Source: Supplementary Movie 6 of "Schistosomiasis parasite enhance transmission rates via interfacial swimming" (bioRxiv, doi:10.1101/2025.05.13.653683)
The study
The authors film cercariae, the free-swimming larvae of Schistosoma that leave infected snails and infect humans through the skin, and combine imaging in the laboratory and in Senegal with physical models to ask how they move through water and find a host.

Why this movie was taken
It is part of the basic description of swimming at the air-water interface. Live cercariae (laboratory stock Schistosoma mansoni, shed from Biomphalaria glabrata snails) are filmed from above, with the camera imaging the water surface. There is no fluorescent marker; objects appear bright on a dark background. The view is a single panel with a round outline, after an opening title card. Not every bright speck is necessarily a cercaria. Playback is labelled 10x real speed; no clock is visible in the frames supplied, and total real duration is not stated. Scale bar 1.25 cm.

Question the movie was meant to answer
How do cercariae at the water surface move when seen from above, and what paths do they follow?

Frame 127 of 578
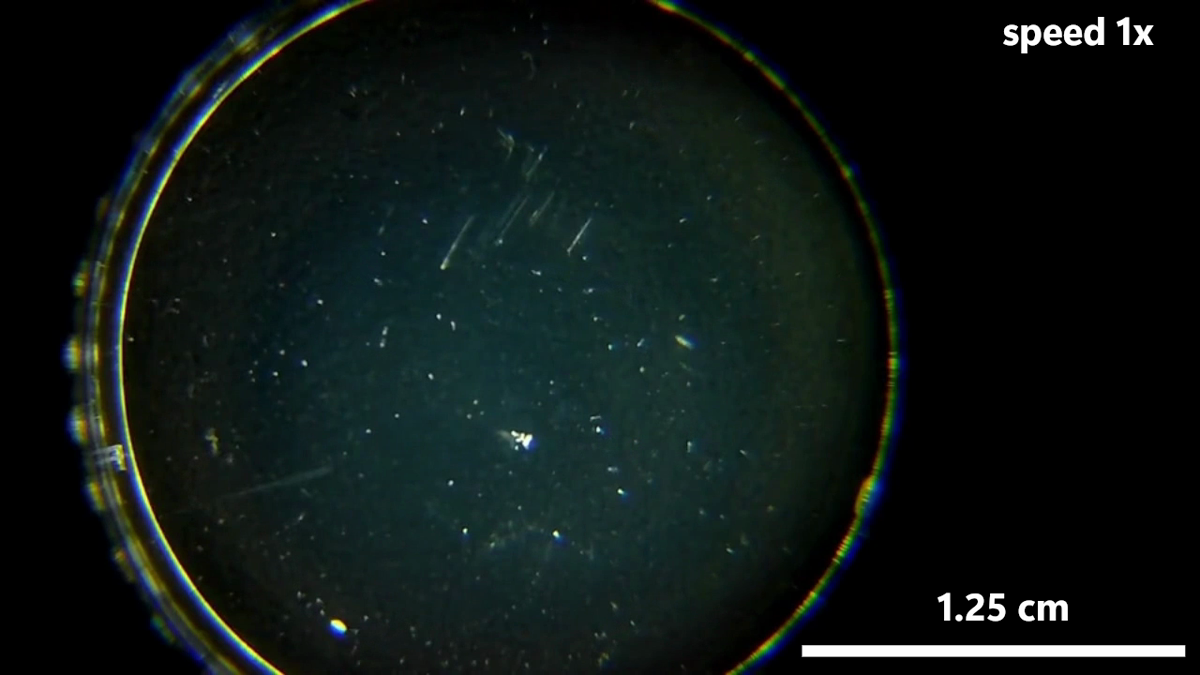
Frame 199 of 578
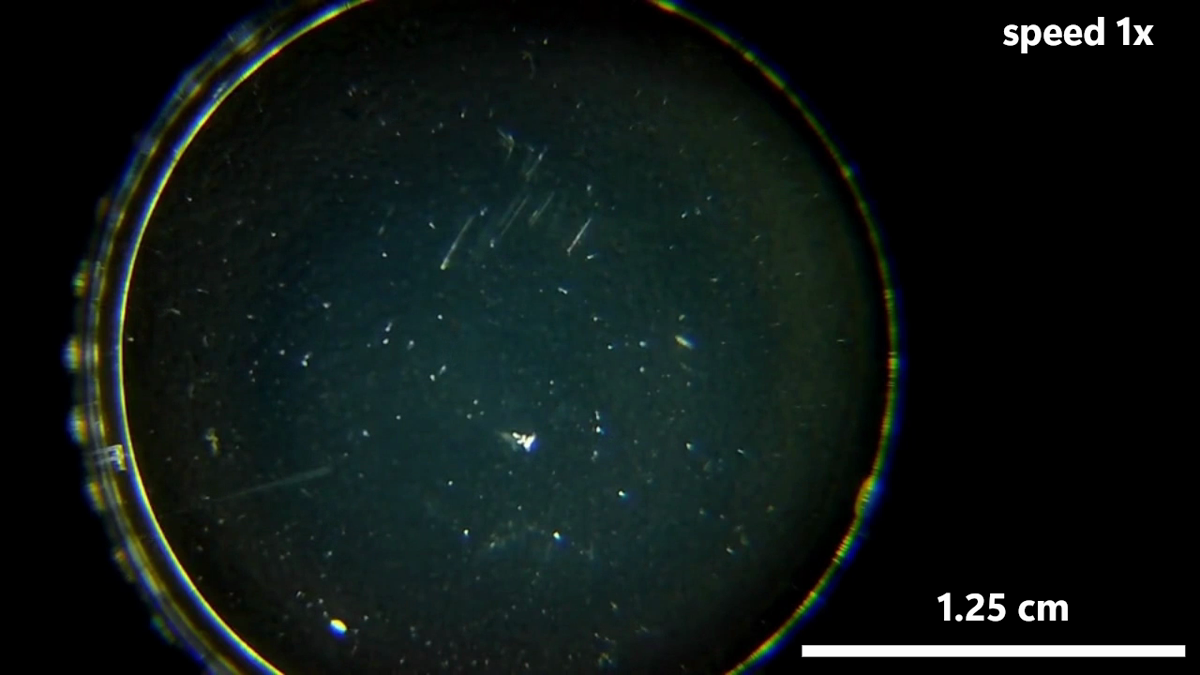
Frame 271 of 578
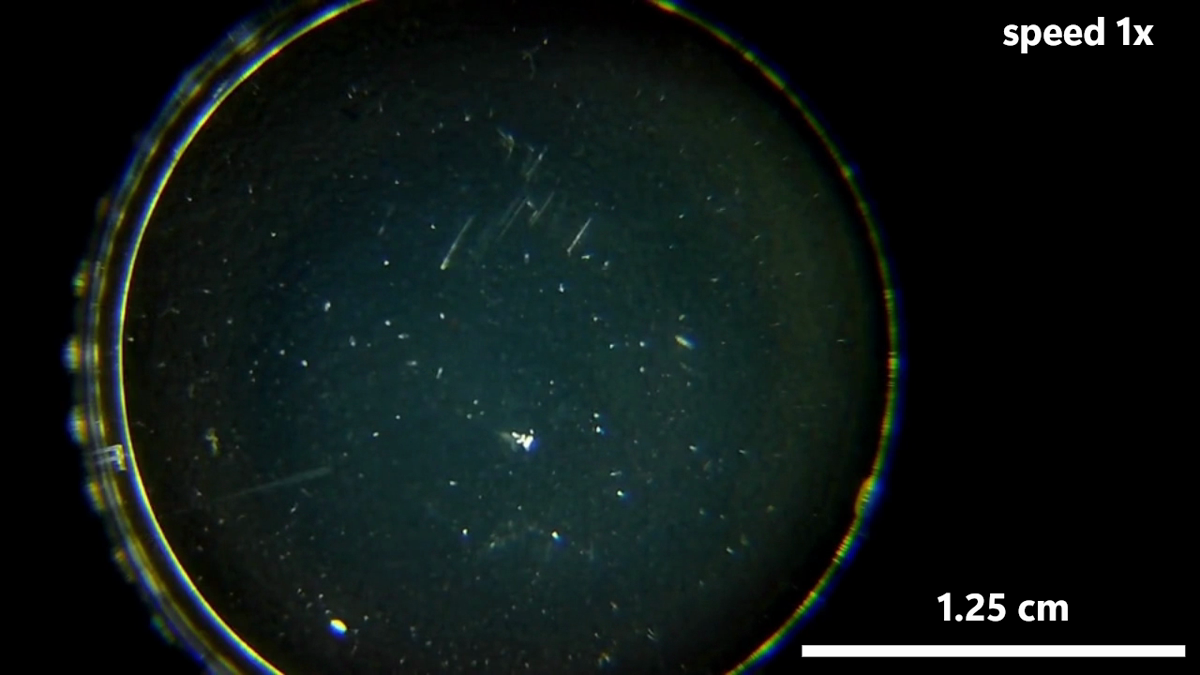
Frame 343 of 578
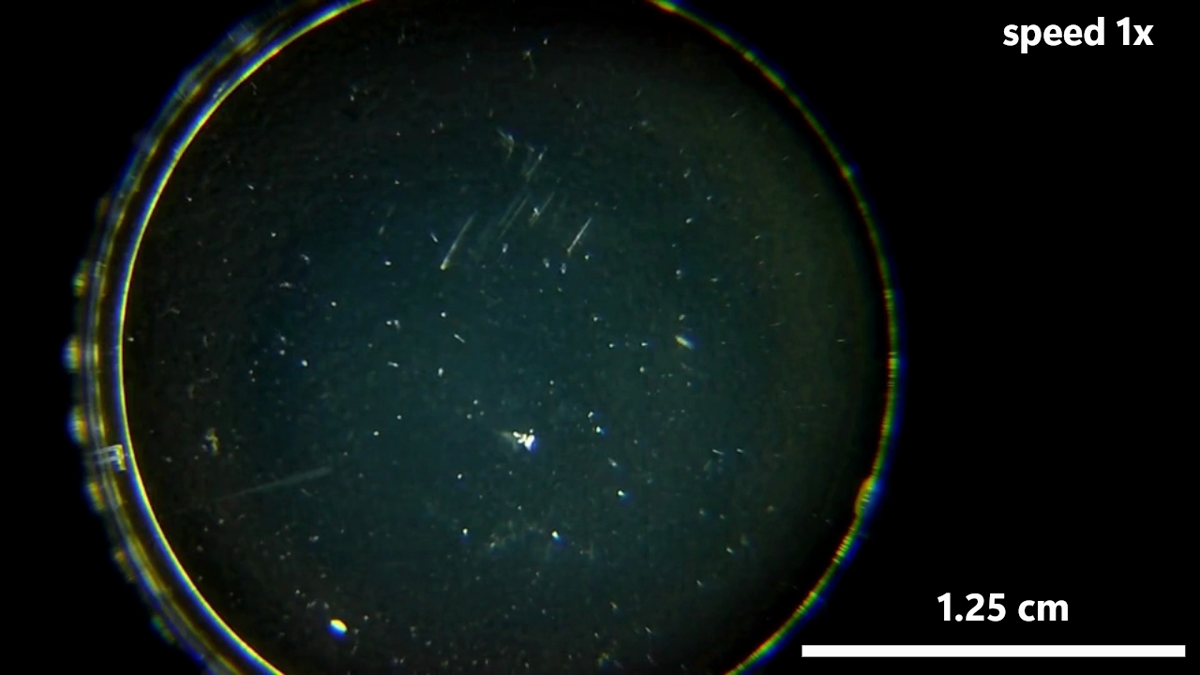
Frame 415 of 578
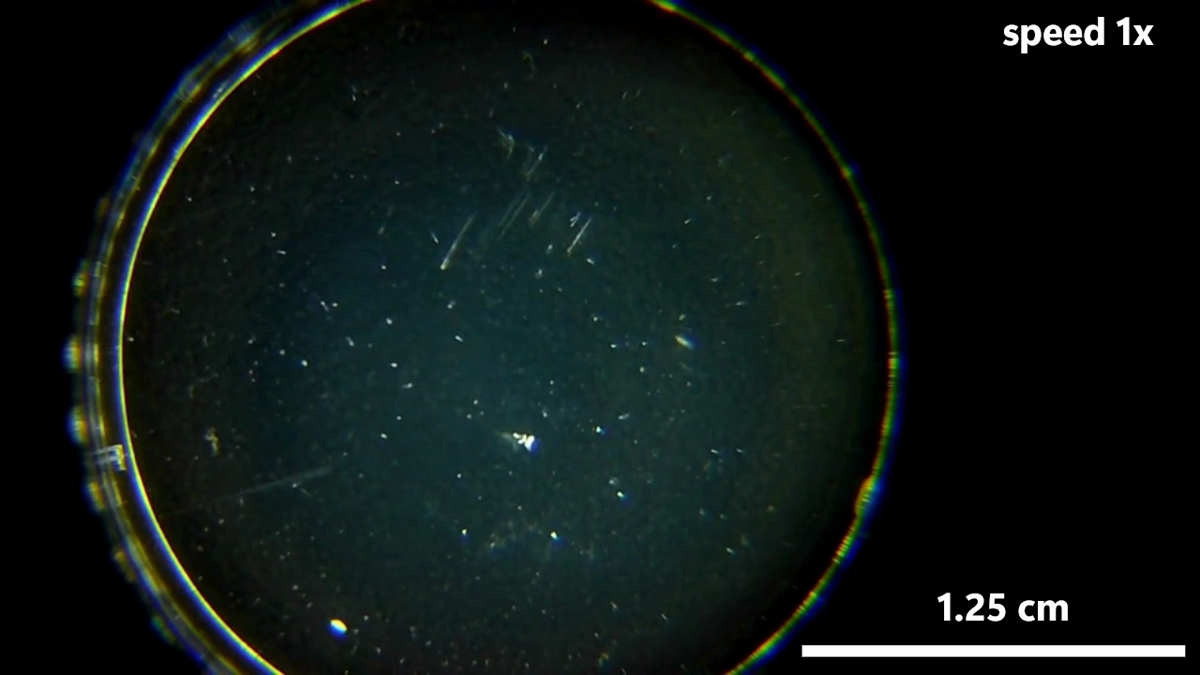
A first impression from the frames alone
A larva's turning sense seems to be its own lasting trait and survives a rest. Seen: one larva loops anticlockwise at about 0.5 mm radius, stops dead, restarts in the same sense and is still turning that way after the switch to 10x. Another keeps going clockwise at about 0.8 mm radius and returns to within 0.1 mm of an earlier position. Neighbours turn oppositely at the same time, so a shared swirl does not explain it. Inference: if handedness survives a pause in beating, its source is more likely fixed (body shape, tail attachment, or which side faces the air) than a momentary beat setting. A larva pinned at the interface may be unable to roll, so the asymmetry is not averaged out. A test follows: if the sense depends on which side faces up, it should flip when a larva leaves the surface and returns the other way up.

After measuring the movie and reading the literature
Larvae lean one way but can switch
Schistosome larvae circling at the water surface kept the same turning direction in 18 of 26 successive swimming bouts and reversed it in 8, so direction looks at most like a leaning of each larva and not a fixed trait.

What could not be tested comes first. The movie does not show which side of a larva faces the air, surface and deeper bouts cannot be compared, and few rests are free of neighbours. The cause of any bias is therefore untested.

Cercariae at the surface swim in arcs and circles, stop, and start again; the paper says they sink during such stops, which a top view does not show. The first reader proposed that circling sense belongs to the individual and survives a rest.

The two animals described are real. The anticlockwise one turned 560 degrees, rested 90 frames and turned 412 degrees the same way (crops). Followed by eye into the 10x part it stayed anticlockwise through further rests. The clockwise one turned 844 degrees without stopping, so it does not test a rest.

Across the 10x part, 18 of 26 successive bout pairs in 17 tracks kept their sense, against 12.9 expected (p 0.036); 8 flipped, and 7 of the 17 tracks were mixed. Signed curvature correlates between bouts (44 pairs, rho 0.34, p 0.013). Three stricter or alternative cuts are not significant (p 0.107, 0.12, 0.19), and leaving one track out lowers rho. Where no other spot lay within 20 px, 6 of 9 pairs agreed, too few to exclude identity swaps.

Reversals are clear in some tracks. B200 turned clockwise almost three times, rested, arced anticlockwise, and later turned clockwise again with nothing within 24 px around the rests. B201 reversed across a rest; the detector marks a spot 10 px away, but the crops show one moving larva. A92 reversed with no pause. A fixed trait is therefore rejected for these tracks.

In the inclined-view movie, 29 of 32 tracklets, and 8 of 8 turning over 200 degrees, are clockwise on screen. This is one animal by caption, mixed with debris, with one possible opposite arc.

The paper gives the population sense (Fig. S7A), one animal looping through pauses (Fig. S6A) and this movie's projection (Fig. 4B). I found no statement on persistence within an individual. This movie is mostly clockwise on screen, opposite to Fig. S7A, perhaps a view convention. The nearest known result opened is individual turning bias in zebrafish larvae.

My reading, about 55% likely and limited to these tracks: a modest bias that outlasts rests but can reverse. Long tracking of isolated larvae with body side scored would decide.

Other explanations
(a) Fixed, lasting handedness as the first reader wrote: about 5%. Came out against: 8 of 26 pairs flip, 7 of 17 tracks are mixed, A92 flips without a rest. (b) No individual bias, only this movie's clockwise excess: about 25%. The permutations keep that excess and give p 0.01-0.036 in four tests but 0.107, 0.12 and 0.19 in three. (c) Identity swaps making or hiding persistence: about 12%. Most rests have another spot within 20 px; the uncrowded subset (6 of 9; within 25 px 4 of 5) is too small to decide. (d) Local water motion: about 3%; neighbours turn oppositely. As an untested mechanism inside the best explanation: sense set by the side facing the air. It would allow flips after a rest, but A92's mid-swim reversal would need a roll.

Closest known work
Nearest opened: PMC8685292, larval zebrafish with sustained left or right turning types plus unbiased individuals; same kind of result, different animal, neural cause, many more animals. For the same organism: PMC2632657 (opened) defines 'circular line' swimming of S. mansoni and S. rodhaini cercariae, a definite circle with no random direction changes; passages read do not score sense. PMC5822344 (opened): E. coli at an air-liquid interface, mostly counterclockwise, 14% clockwise, arcs joined by tumbles; sense set by flagella and interface. PMC3531390 (abstract only): C. elegans motor handedness. Left as new: only the within-track persistence count, with reversals, for cercariae. Searches cover titles and abstracts of open papers.

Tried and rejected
Duplicate frames: many alternate 1x frames are near repeats; no effect on sense. False playback label: rejected. Shared swirl: unlikely. First two attempts to follow the swimmer in supplementary movie 5 locked onto drifting debris and were replaced by tracklets. Tight loops flipping less often: not shown. Correction to my first draft: flips are 8 of 26, not 7, and clockwise tracklets in supplementary movie 5 are 29 of 32, not 30.

